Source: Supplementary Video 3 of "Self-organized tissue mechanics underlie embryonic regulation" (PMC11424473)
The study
The authors image quail embryos from stage XI, cut or otherwise perturb them, and compare tissue movement and gene expression with a mechanical model of the embryo margin (border between embryonic and extraembryonic territories).

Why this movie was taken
It follows anterior halves after UV-laser bisection. Top, model: sketch of the cut; profiles along the margin of contractility (magenta), tension (green) and velocity (black), 0 mm anterior; deforming grid. Bottom, experiments: left block cultured over 10 h, right block 4.5-6 h. Rows: with epiboly (spreading of the epiblast by migration of its edges on the vitelline membrane); epiboly abrogated by laser-uncoupling the migrating edge; the same plus H1152, which lowers myosin activity. Each set shows membrane GFP, a deformation map computed from tissue motion (red contraction, blue expansion), then a stain of the fixed half: SNAI2 (late primitive streak marker; dark) or GDF1 mRNA (secreted TGF-β-family factor; rainbow colours). Imaged every 6 min; no clock or scale bar printed.

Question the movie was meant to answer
How does an isolated anterior half deform, does it express GDF1 or SNAI2, and do epiboly or H1152 make a difference?

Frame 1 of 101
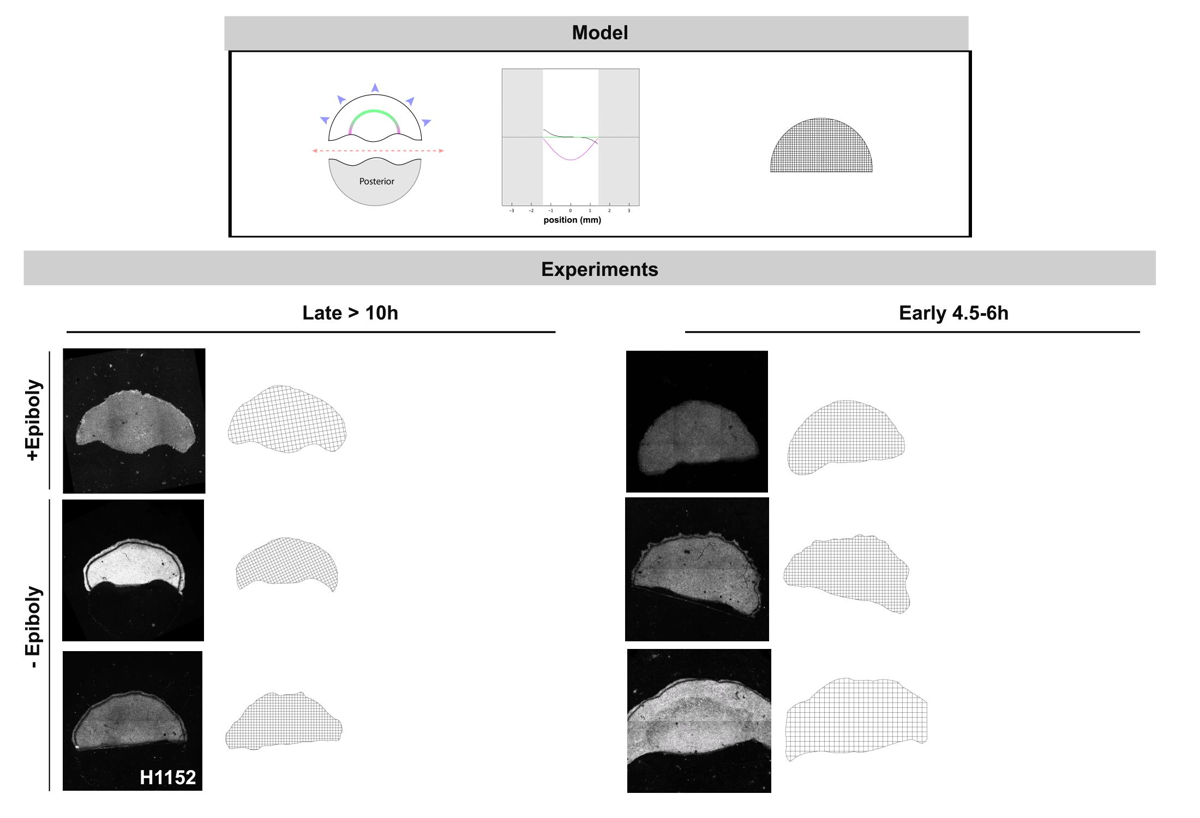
Each specimen is the anterior half of a quail blastoderm, an epithelial disc freshly separated from its posterior. In the intact embryo, the posterior margin contracts through actomyosin cables and pulls the rest of the margin toward it, driving tissue flows that help form the primitive streak. GDF1 is expressed there and promotes streak formation. Meanwhile, edge cells crawl outward on the vitelline membrane and put the sheet under tension.

From other work on avian embryos, isolated anterior halves can regulate and form a new axis, often starting near a cut end. The experiment asks whether mechanics guides this: removing epiboly should lower the tension resisting margin contraction, while H1152, a ROCK inhibitor, should weaken contraction itself. In the model, contractility starts lowest at the anterior pole and rises toward both cut ends, so those ends are the likely places for a new contractile centre.

For now the halves are at their starting point. Membrane GFP shows broad caps with open cut edges and no visible streak. A dark gap inside the rim of the minus-epiboly halves fits laser uncoupling of the migrating edge. The maps are uncoloured, regular grids, the reference for later strain. No stains are shown yet, so fate cannot be judged.

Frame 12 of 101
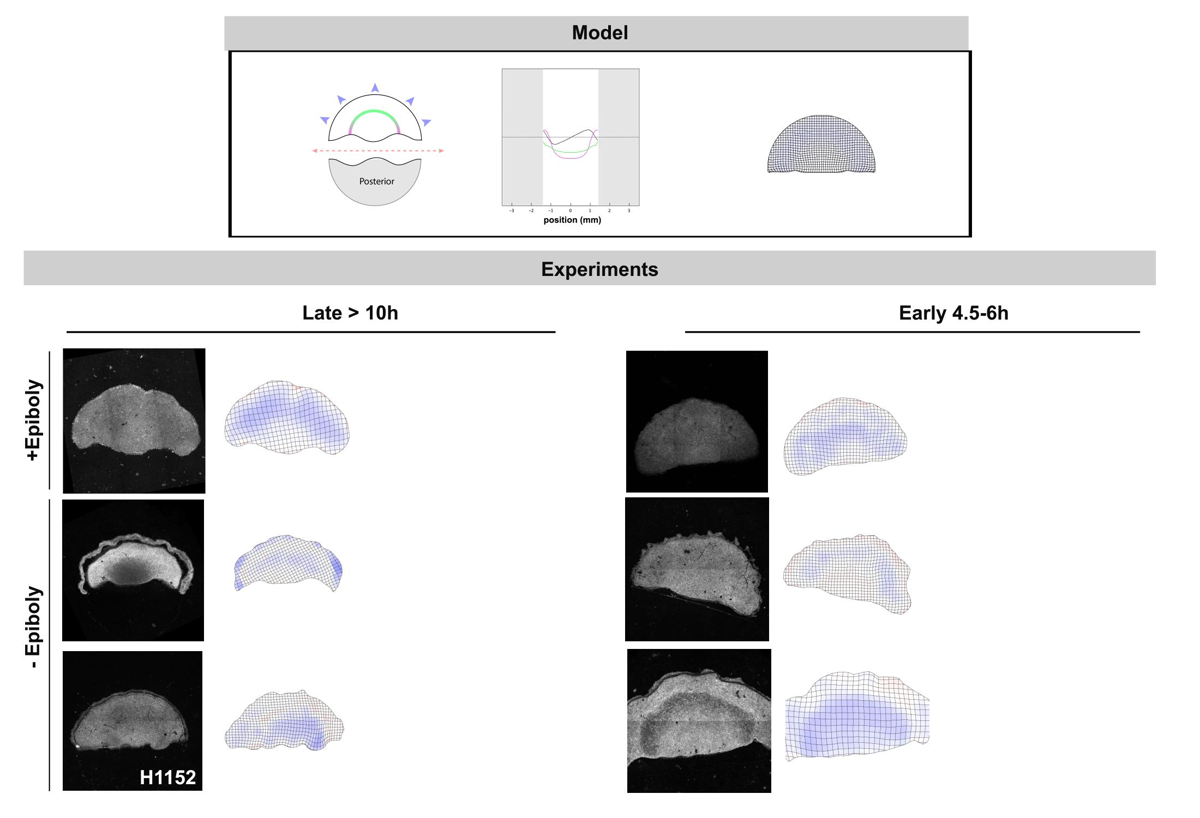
Over this first hour or so (about 66 min at 6 min per frame), the halves mainly expand, and no contractile centre has yet emerged at a cut end. With epiboly, edge cells probably stretch the sheet as they crawl: the late half broadens, and expansion builds steadily in an arc through its interior.

In the late uncoupled half, the severed rim keeps moving outward as a wavy ribbon, so its edge cells probably still migrate without transmitting their pull. The gap narrows in places, then widens abruptly at about 30 min, perhaps by a repeat cut. The strong expansion mapped near the cut corners lies over this gap, so it mostly records the rim parting from the sheet; the sheet itself stretches only faintly. The early uncoupled half largely heals its narrower gap. It barely deforms for about 45 min, then starts to expand as the rim rejoins, as expected if edge pull returns.

The H1152-treated halves expand too, broadly in the early specimen, and the late one bulges across its cut edge, consistent with lower myosin activity offering less resistance. In the model, contractility stays lowest anteriorly, while velocity converges on a point just inside each cut end. The tissue maps do not yet show matching contraction.

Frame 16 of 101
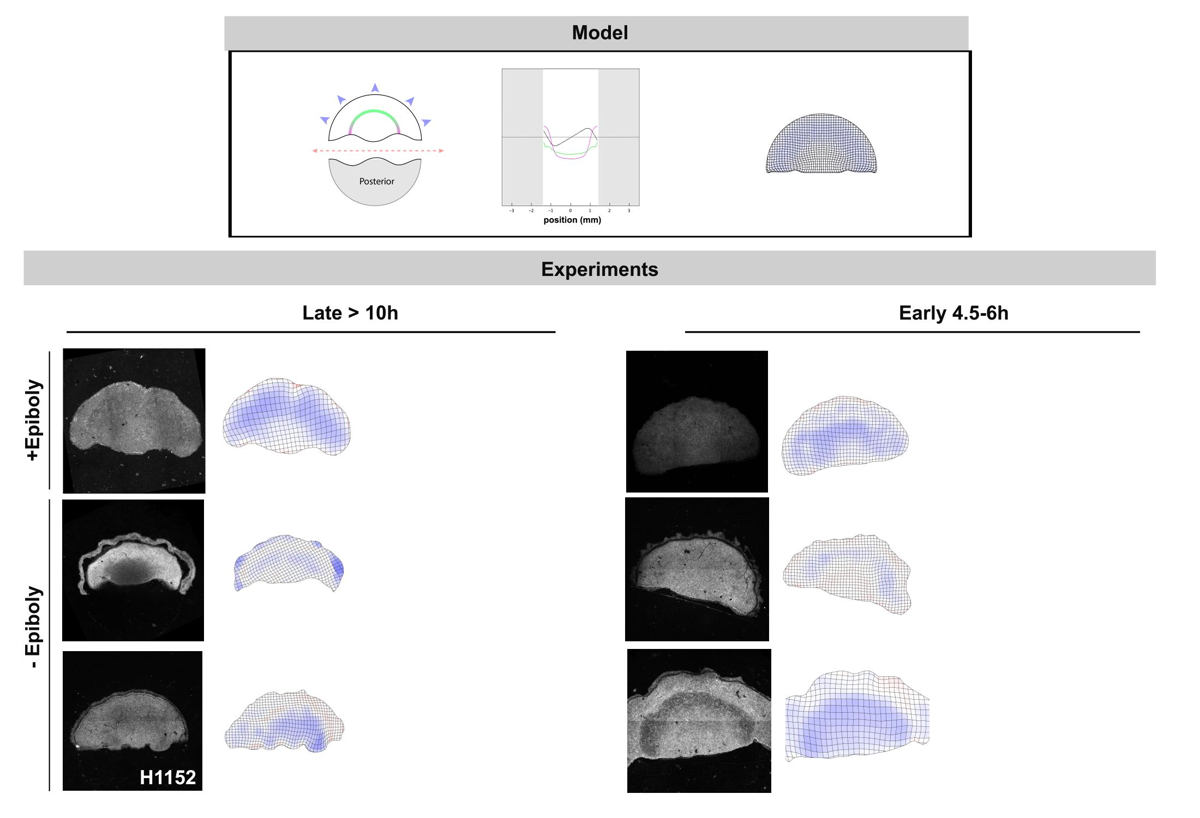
Epiboly continues to stretch the intact-edge halves over these 24 minutes or so. Expansion deepens in the arc through the interior of both, most clearly in the early one, while the cut ends still show no concentrated contraction.

The early uncoupled half changes abruptly. Its rim had largely rejoined the sheet, but within one 6-min step a sharp dark gap reopens along the flanks as well as the anterior edge. Crawling would open such a gap gradually, so this is probably a second laser cut, needed because the severed edge heals. Expansion, which had been rising since the rim rejoined, dips by about a tenth and then climbs more slowly, and faint contraction appears toward the cut side, as expected when outward pull is lost again.

H1152-treated halves keep expanding, and the late one spreads across its cut edge in several lobes. In the model, contractility strengthens at both cut ends and velocity grows, so simulated flow toward them is ahead of clear tissue contraction.

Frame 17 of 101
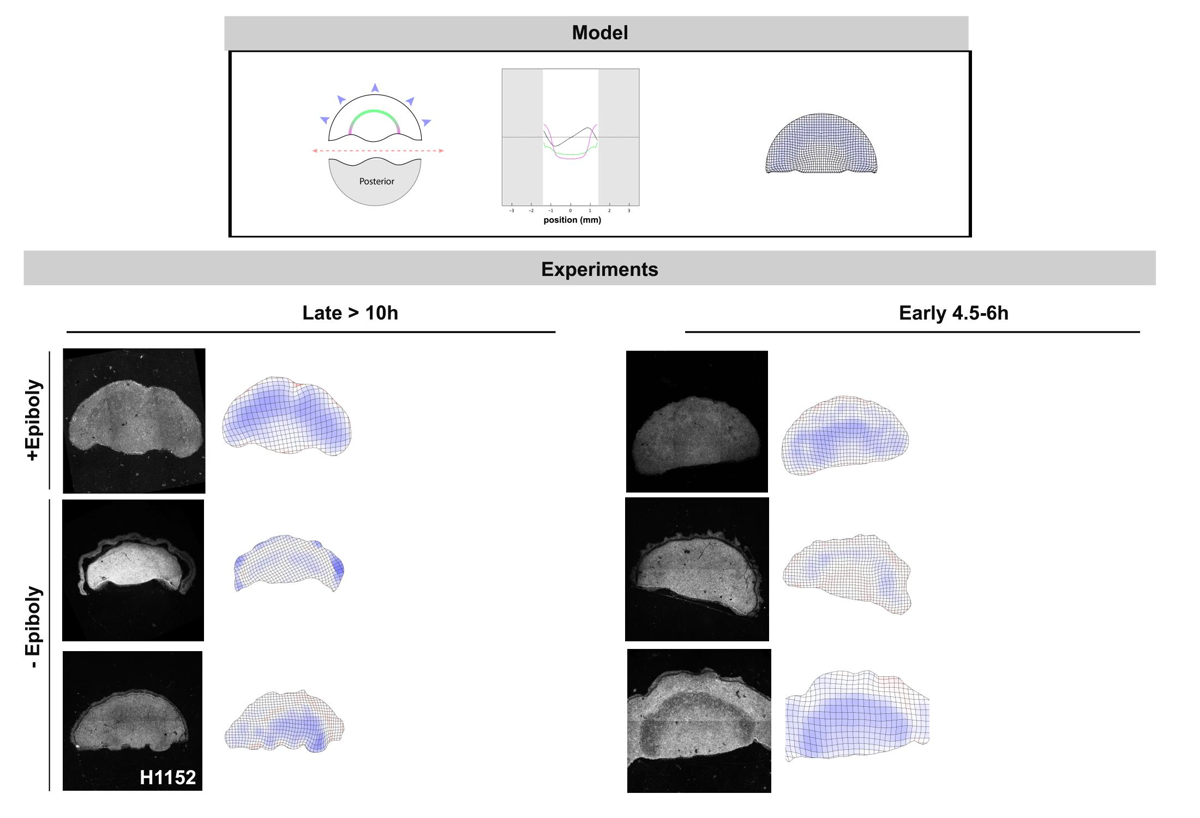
Little tissue deformation occurs in this 6-min step. Epiboly probably keeps stretching the late intact-edge half, where the interior arc of expansion deepens slightly and the cut ends still show no focused contraction. The other halves essentially hold their pattern, including the early uncoupled one, which neither springs back nor contracts much further after its gap reopened.

The late uncoupled half evens out in membrane GFP: its dim centre, which had appeared as suddenly about an hour earlier, becomes as bright as its surroundings while the detached rim fades. Its outline and strain map barely change, so this is probably a shift in focal plane, with centre and rim lying at different heights, rather than cell thickening, contraction or a change in GFP expression. The dim centre should not be read as a thinned or specialised region. The sheet and rim stay separated along the flanks, so the edge cells remain mechanically disconnected there, and the strongest mapped expansion still lies over that gap rather than in the sheet.

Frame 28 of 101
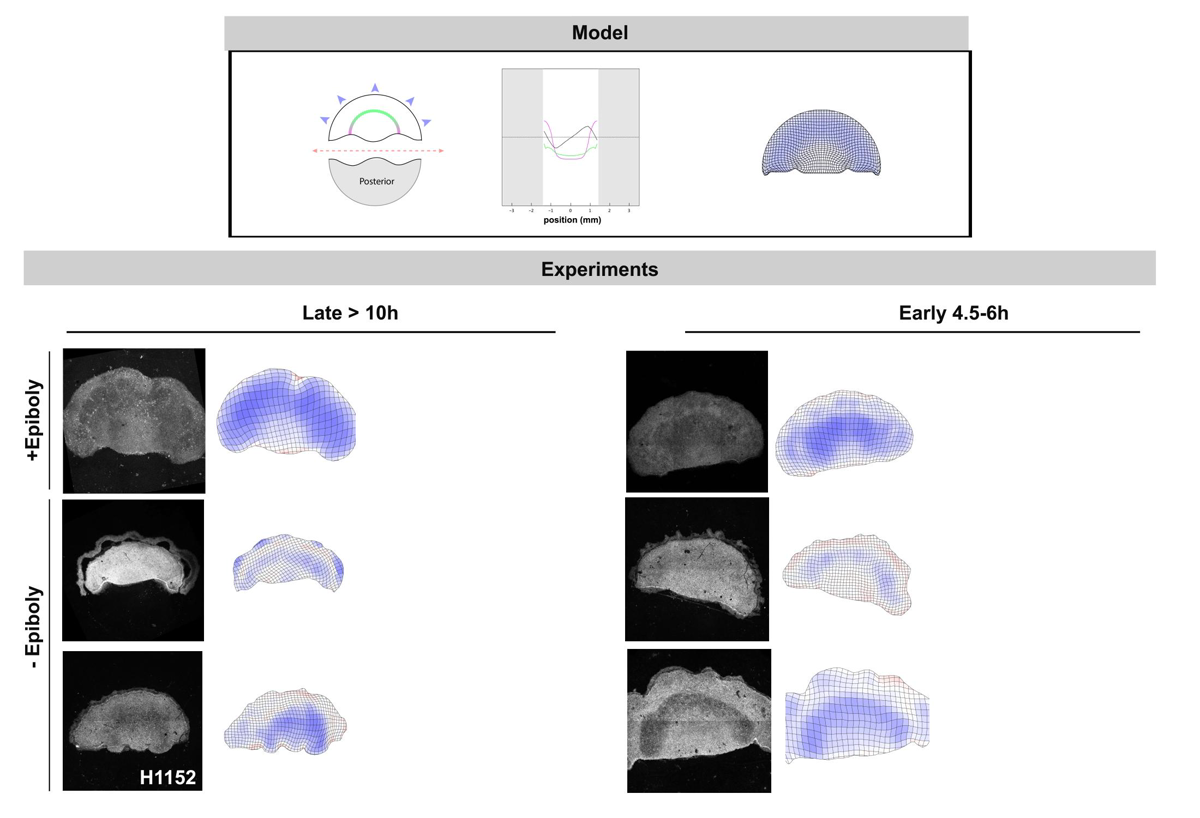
Epiboly is now clearly separating the conditions. Over these 66 minutes or so, the intact-edge halves keep growing outward and their expansion arc deepens steadily, most in the late half, as expected if crawling edge cells steadily stretch the extraembryonic tissue. The uncoupled halves barely change in outline. The late one does develop a faint interior arc of its own while much of its gap is open, so some expansion there may come from growth or tissue relaxation. The early one narrows its reopened gap again, and weak contraction along its anterior rim follows that seam, probably as the wound draws together. A separate weak contraction appears in the embryonic tissue beside the cut, toward one end.

With H1152, expansion increases slowly, concentrated toward the cut side in the late half, whose rim is nearly rejoined. This fits weaker myosin resistance, though variation between embryos could also explain it.

No experimental half yet has a strong contractile focus at a cut end, whereas the model's end peaks and opposed flows have grown. Bright specks appear over one flank and the anterior centre of the late intact half; they may be rounded or yolky cells, but GFP alone cannot identify them.

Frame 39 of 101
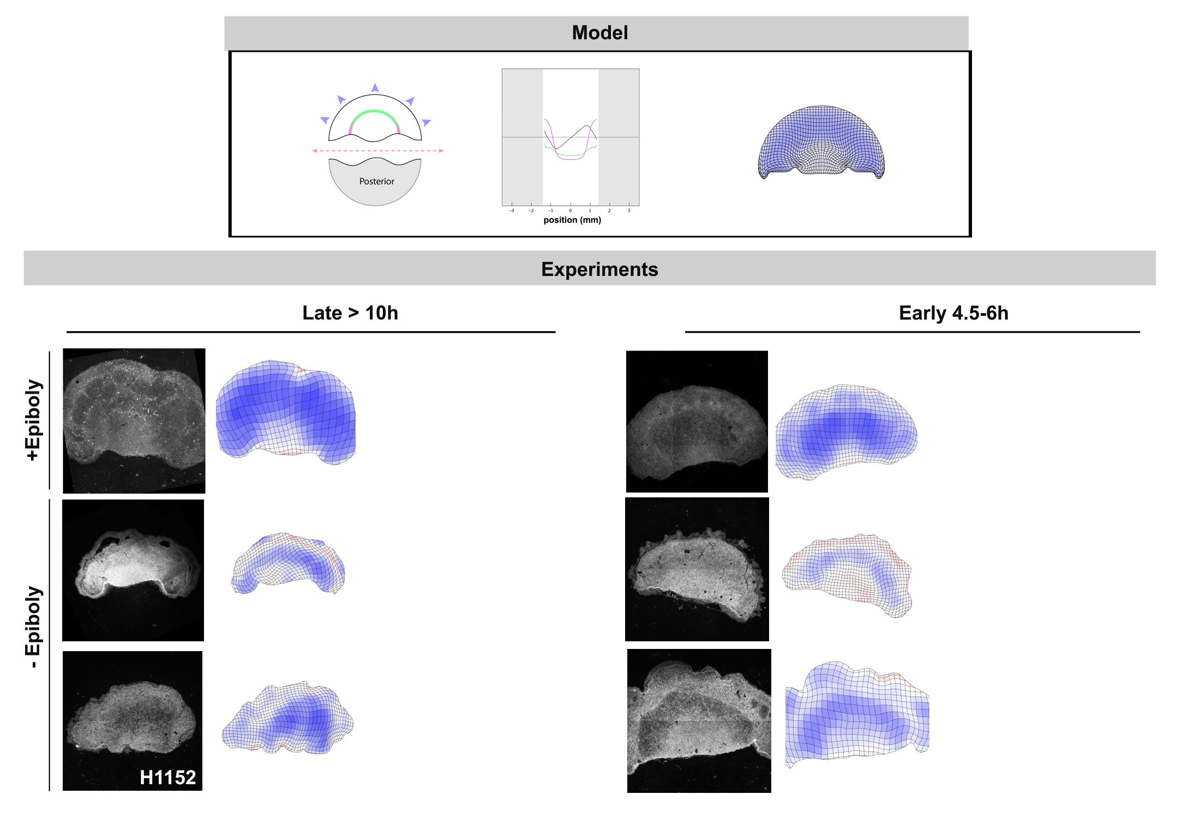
The detached rim and sheet of the late uncoupled half come back together over these 66 minutes or so, probably by wound healing between their free edges. The gap narrows along the flanks first, leaving only a few holes anteriorly, while the outer outline moves little, so tissue fills the gap rather than the rim collapsing inward. Edge pull may therefore be partly restored; in chick, ablating edge cells stops epiboly only transiently (PMC12137940). This half also bows, its cut side becoming more concave, and a very faint contraction appears beside the cut toward one end.

In the early uncoupled half, contraction spreads through the embryonic territory beside the cut, strongest toward one end and inside the expansion arc. This suggests that contraction shows more readily after edge tension has been lowered, even for a time, since its rim too has largely rejoined.

Epiboly keeps stretching the intact-edge halves: extraembryonic expansion goes on rising in the late one, while its central embryonic tissue stays almost unstrained. The last of the rim gap closes in the late H1152 half, and its expansion speeds up two- to threefold, as expected if its edge again pulls on a softened sheet. It contracts only weakly, along its cut edge.

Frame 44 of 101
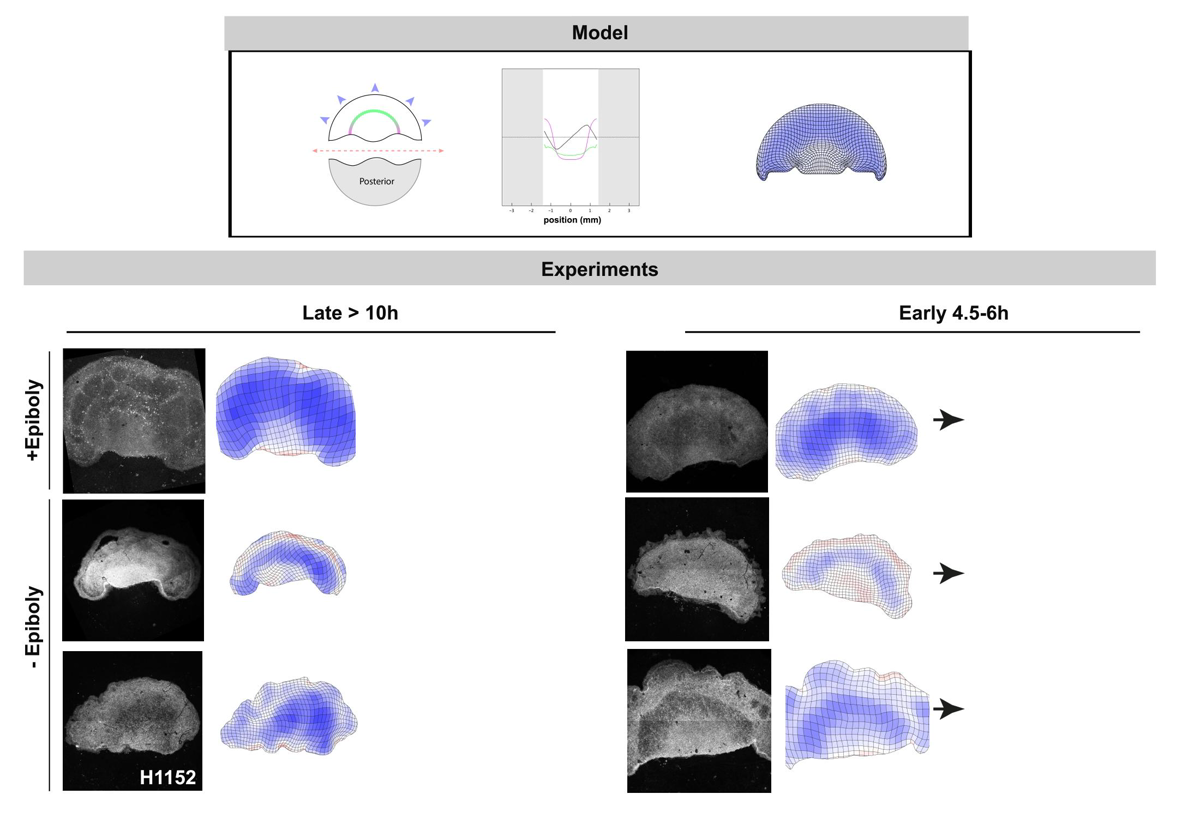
The early halves have probably reached the end of live culture: their shape and strain barely change over these 30 minutes, and arrows now lead toward the fixed-tissue result. They stop with distinct mechanics: strong interior expansion with epiboly, weak contraction beside the cut in the uncoupled half, and broad expansion with H1152. None has a strong contractile focus at a cut end, so GDF1, if present, would precede large-scale contraction there. No stain is visible yet.

The late halves keep deforming. In the uncoupled one, healing continues until an anterior opening on one flank is the main gap left. Contraction lines the anterior rim near the closing wound, perhaps as its edges draw together, while the expansion arc deepens and the sheet bows further, its cut ends curling inward. The late H1152 half still expands, mostly toward one side, and epiboly widens the intact half.

In the model, tissue now compacts at both margin ends, a pattern no experimental half clearly shows.

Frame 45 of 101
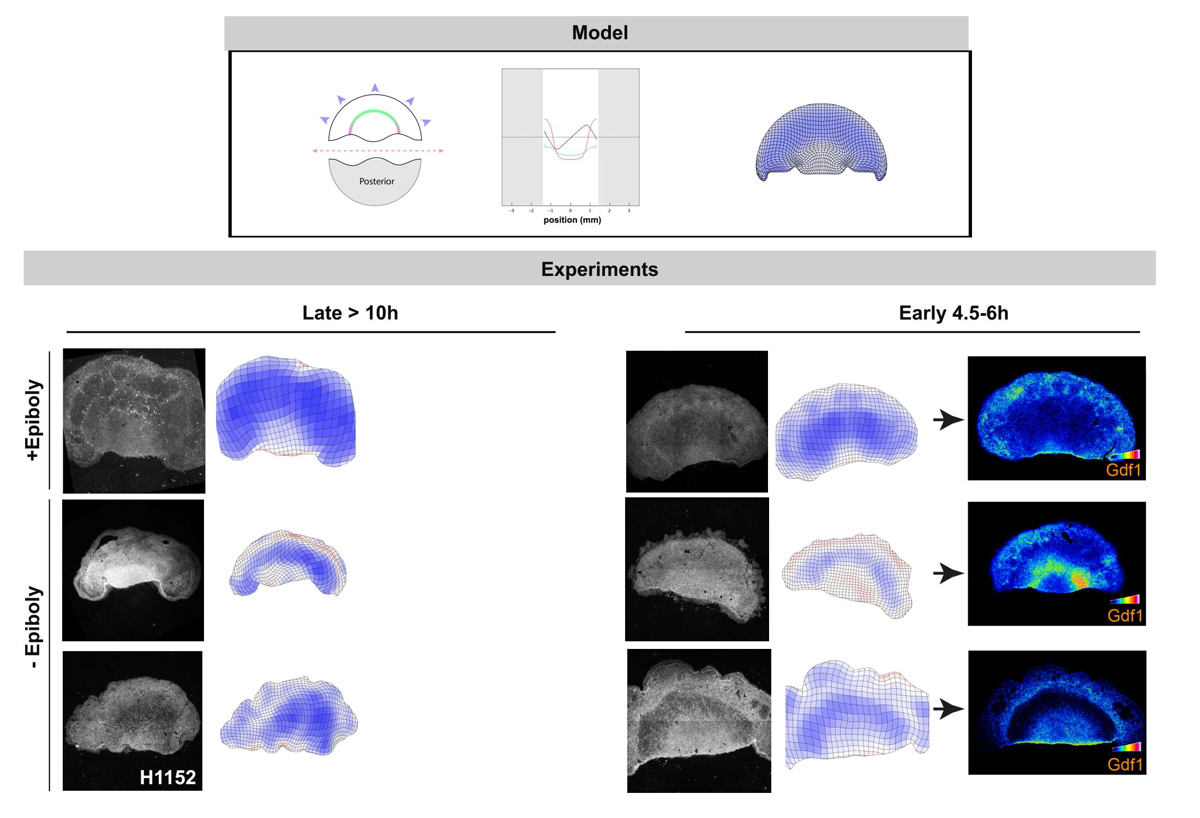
Releasing the half from epiboly appears to allow GDF1 expression in the margin, provided myosin remains active. In the fixed early uncoupled half, GDF1 mRNA forms an arc around the embryonic territory, peaking near one cut end. As displayed, that end is on the same side as the half's strongest contraction, although the contraction lies in the embryonic tissue next to the arc. One-sided onset is known from chick, where isolated anterior halves switch on cVG1/GDF1 at one cut corner, detectably 4-5 h after bisection (PMC4371885). With epiboly, there is only weak, patchy signal in the extraembryonic tissue and a thin line along the cut. The H1152 half, also uncoupled, has no such arc or focus, just diffuse low signal and a similar cut-edge line, which may be a wound or staining effect.

Since both uncoupled halves were cut, wounding alone does not explain the difference. The likely explanation is that lower tension lets the margin contract, and contraction promotes GDF1, though H1152 could also affect transcription less directly. These are single examples and endpoints, so they cannot show whether contraction preceded GDF1. The live halves barely change in this step.

